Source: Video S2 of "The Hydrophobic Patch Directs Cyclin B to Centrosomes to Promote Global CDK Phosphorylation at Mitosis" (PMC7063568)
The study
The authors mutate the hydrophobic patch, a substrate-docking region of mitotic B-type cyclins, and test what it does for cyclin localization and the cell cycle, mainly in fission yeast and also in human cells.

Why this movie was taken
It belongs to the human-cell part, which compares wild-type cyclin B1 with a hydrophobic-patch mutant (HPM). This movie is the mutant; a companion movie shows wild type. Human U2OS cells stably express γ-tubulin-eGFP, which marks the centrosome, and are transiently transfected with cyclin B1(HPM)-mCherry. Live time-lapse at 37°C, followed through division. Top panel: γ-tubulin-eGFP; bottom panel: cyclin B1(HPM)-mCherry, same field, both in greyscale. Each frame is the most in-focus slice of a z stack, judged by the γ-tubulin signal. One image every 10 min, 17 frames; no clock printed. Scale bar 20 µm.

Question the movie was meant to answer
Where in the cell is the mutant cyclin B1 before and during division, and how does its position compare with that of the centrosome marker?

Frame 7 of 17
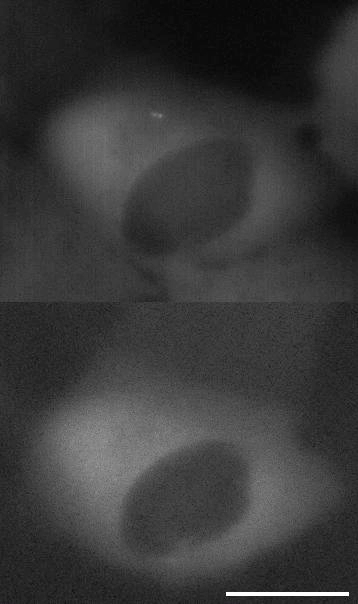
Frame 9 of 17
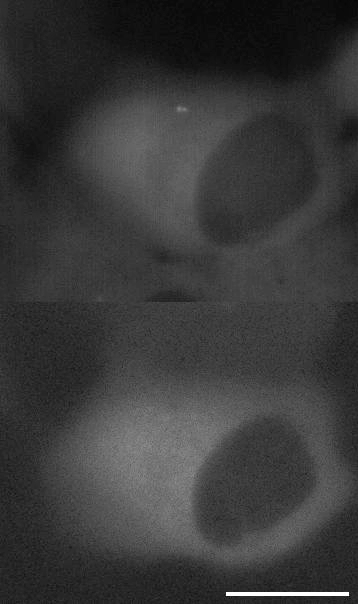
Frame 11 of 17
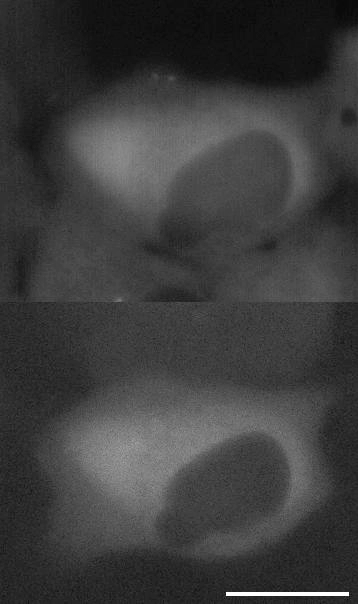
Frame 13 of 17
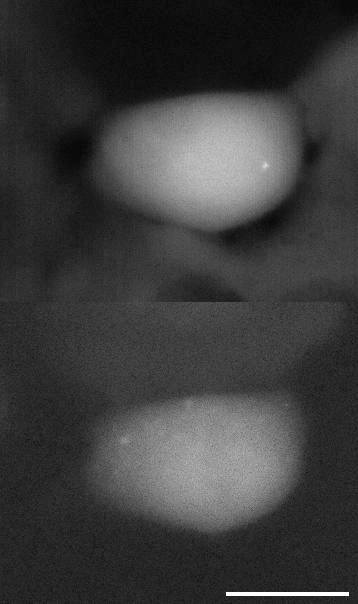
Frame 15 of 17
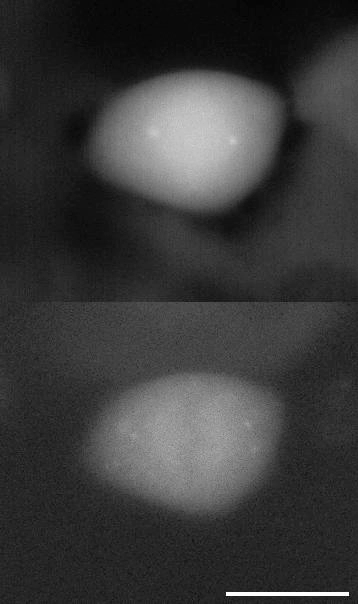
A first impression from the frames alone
In prophase, soluble γ-tubulin loses its nuclear exclusion while cyclin B1(HPM) keeps a sharp nuclear outline. Seen: in frame 11 both proteins are excluded from the nucleus. In frame 12 the γ-tubulin-eGFP outline has almost vanished, while cyclin B1(HPM)-mCherry still shows a clear, darker nucleus. Cytoplasm thickening above and below the nucleus should weaken both outlines, so thickness alone does not easily explain the difference, although the mCherry contrast was stronger to begin with. Established: in prophase, cyclin B1-Cdk1 is normally actively imported before the envelope breaks down, and the wild-type companion described in my notes becomes brighter in the nucleus than around it. Inference: either the mutant imports poorly or late, perhaps because docking helps activate or load the complex for import, or the envelope is becoming permeable to some soluble proteins before others. This is one time point in one cell, and frame 12 may simply be an earlier moment of prophase than the wild-type frame.

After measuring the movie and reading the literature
Mutant cyclin lags γ-tubulin into the prophase nucleus
In one image of one dividing human cell, the centrosome protein γ-tubulin had almost lost its nuclear boundary while a docking-mutant cyclin B1 was still partly kept out; in the single normal-cyclin cell filmed for comparison, the cyclin boundary was already gone.

The claim rests on one frame of one mutant cell and one wild-type cell, and the tests that would establish a cause (more cells, a permeability reporter, fast imaging, Cdk1 binding) could not be run. The simplest measure also speaks against it: nucleus/ring ratios rise about 1.7-fold in both channels between frames 11 and 12, as a change of cell shape or slice could do.

Cyclin B1 normally enters the nucleus before envelope breakdown (established; PMC3594322). Here soluble γ-tubulin gives an accidental second marker of the nuclear boundary. In frames 6-11 both proteins are kept out. In frame 12 the centrosomes have separated, the γ-tubulin outline has nearly gone, and mutant cyclin still outlines a darker nucleus. The sharp edge step separates this from smooth thickness: the green step is 0.55-0.72 of the red step in 6 of 6 earlier frames and 0.23 (0.12-0.32) in frame 12. The drop survives other backgrounds, baselines and registration, and an injected edge is recovered. The observation is confirmed for this cell.

The wild-type movie is the only control. With the same free-placement search, γ-tubulin keeps a similar small step in wild-type frame 28 (0.055) and mutant frame 12 (0.058), both only just above chance. Cyclin has no step in the wild-type cell but 0.24 in the mutant. I first took wild-type cyclin to be above cytoplasmic level; the edge test does not show that, so active import before permeabilisation is not proved in either cell. The authors' Fig. 4C stills, labelled 'first time point with nuclear cyclin B1', are frame 13, rounded, for this mutant cell and frame 28, flat, for wild type; they draw no conclusion from it.

The likeliest reading, at about 40%, is that the mutant had not filled the nucleus when the envelope began to leak. Early loss of the barrier is known (PMC8823707). Sequential channel capture, γ-tubulin's own entry route with ordinary early import, or optics remain open; the methods text gives no channel order. One other mutant cell in Fig. 4C may be faintly nuclear, against a full import block. Whether the patch, expression or cell-to-cell timing is responsible is untested.

What is left as new is the order of the two proteins in one cell. No patch-mutant import measurement was found in the papers opened, but Bentley 2007, the likeliest place, was not readable. The decisive test is fast two-colour imaging of many wild-type and mutant cells with an inert reporter.

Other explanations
(a) Channel lag, about 20%: green stack taken later than red as the envelope opened. FOR: best red-green offset moves to (3,-5) px in frame 12 from about (0,-3), though it is also (3,-2) in frame 14. AGAINST: nothing direct; the methods passages read give no channel order or interval. Under this rival HPM was still low just before opening, which keeps part of the import reading.
(b) γ-tubulin enters by its own prophase route and the mutant is at an early stage of ordinary import, about 25%. FOR: green nucleus/ring above 1 in frame 12; the central area looks brighter in green in two other HPM cells of Fig. 4C (by eye). AGAINST: WT cyclin has lost its step at a similar γ-tubulin state, 1 cell only.
(c) Geometry, focus or a slice difference between channels, about 15%: the slice follows centrosomes now over the nucleus. FOR: equal fold rise in both channels, smaller red step. AGAINST: green/red step ratio steady in 6 of 6 earlier frames, then 2-3 fold lower.
Noise or compression alone: below 2% for the drop in ratio.

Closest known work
Nearest opened: PMC8823707 (passages and results): in chicken DT40 cells the envelope loses barrier function in prophase before lamina breakdown. Same: soluble proteins mix before visible breakdown. Differs: 3xGFP-NLS leak and chromatin proteomics; no γ-tubulin, no cyclin mutant. Left as new: only the relative order of γ-tubulin and HPM cyclin in one cell.
PMC5778756 (opened, passages): nuclear permeabilisation dilutes α-tubulin in HeLa; no cyclin comparison.
PMC3594322 (opened, passages): cyclin B1 enters before breakdown; MRAIL patch needed for centrosomes, citing Bentley 2007; no patch-mutant import timing in the passages.
PMC7063568 (source, opened): centrosome loss only.
PMC11554571 (opened, passages): yeast patch follow-up; no human import data in the passages.
PMC5748970 (opened, passage): wild-type cyclin B1 import before breakdown in mouse embryos.
PMC2096604 (Bentley 2007): the likeliest prior test, not in the open collection, not read. 'Not found' is therefore limited to what could be opened.

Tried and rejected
Raw ratios as proof of selective loss: rejected, both rise about 1.7-fold. Misregistration: offset found and corrected, effect stays. Background and baseline choice: effect stays. Blind measurement: rejected by injection. First WT frame 28 comparison was weak: automatic outlines failed in frames 24 and 28, the replacement was chosen to maximise the green edge, and its red and green steps were both tiny (0.040 and 0.017-0.025). Redone with free placement of the frame 27 outline and a comparison with all placements: the green remnant is just above chance and red is at chance. My earlier wording that WT cyclin is clearly above cytoplasm in frame 28 is withdrawn; raw ratios of 1.06-1.14 may reflect thickness. Side observation that cuts against a simple 'no mutant at mitotic centrosomes': broad HPM excess at both centrosomes in frame 12 (15.3, 13.1 grey levels; about -3 to 5 at identified interphase centrosomes; one false spot in frame 5 gave 15.3). Envelope pocket, thickness, bleed-through and weak pericentrosomal signal are not separated.

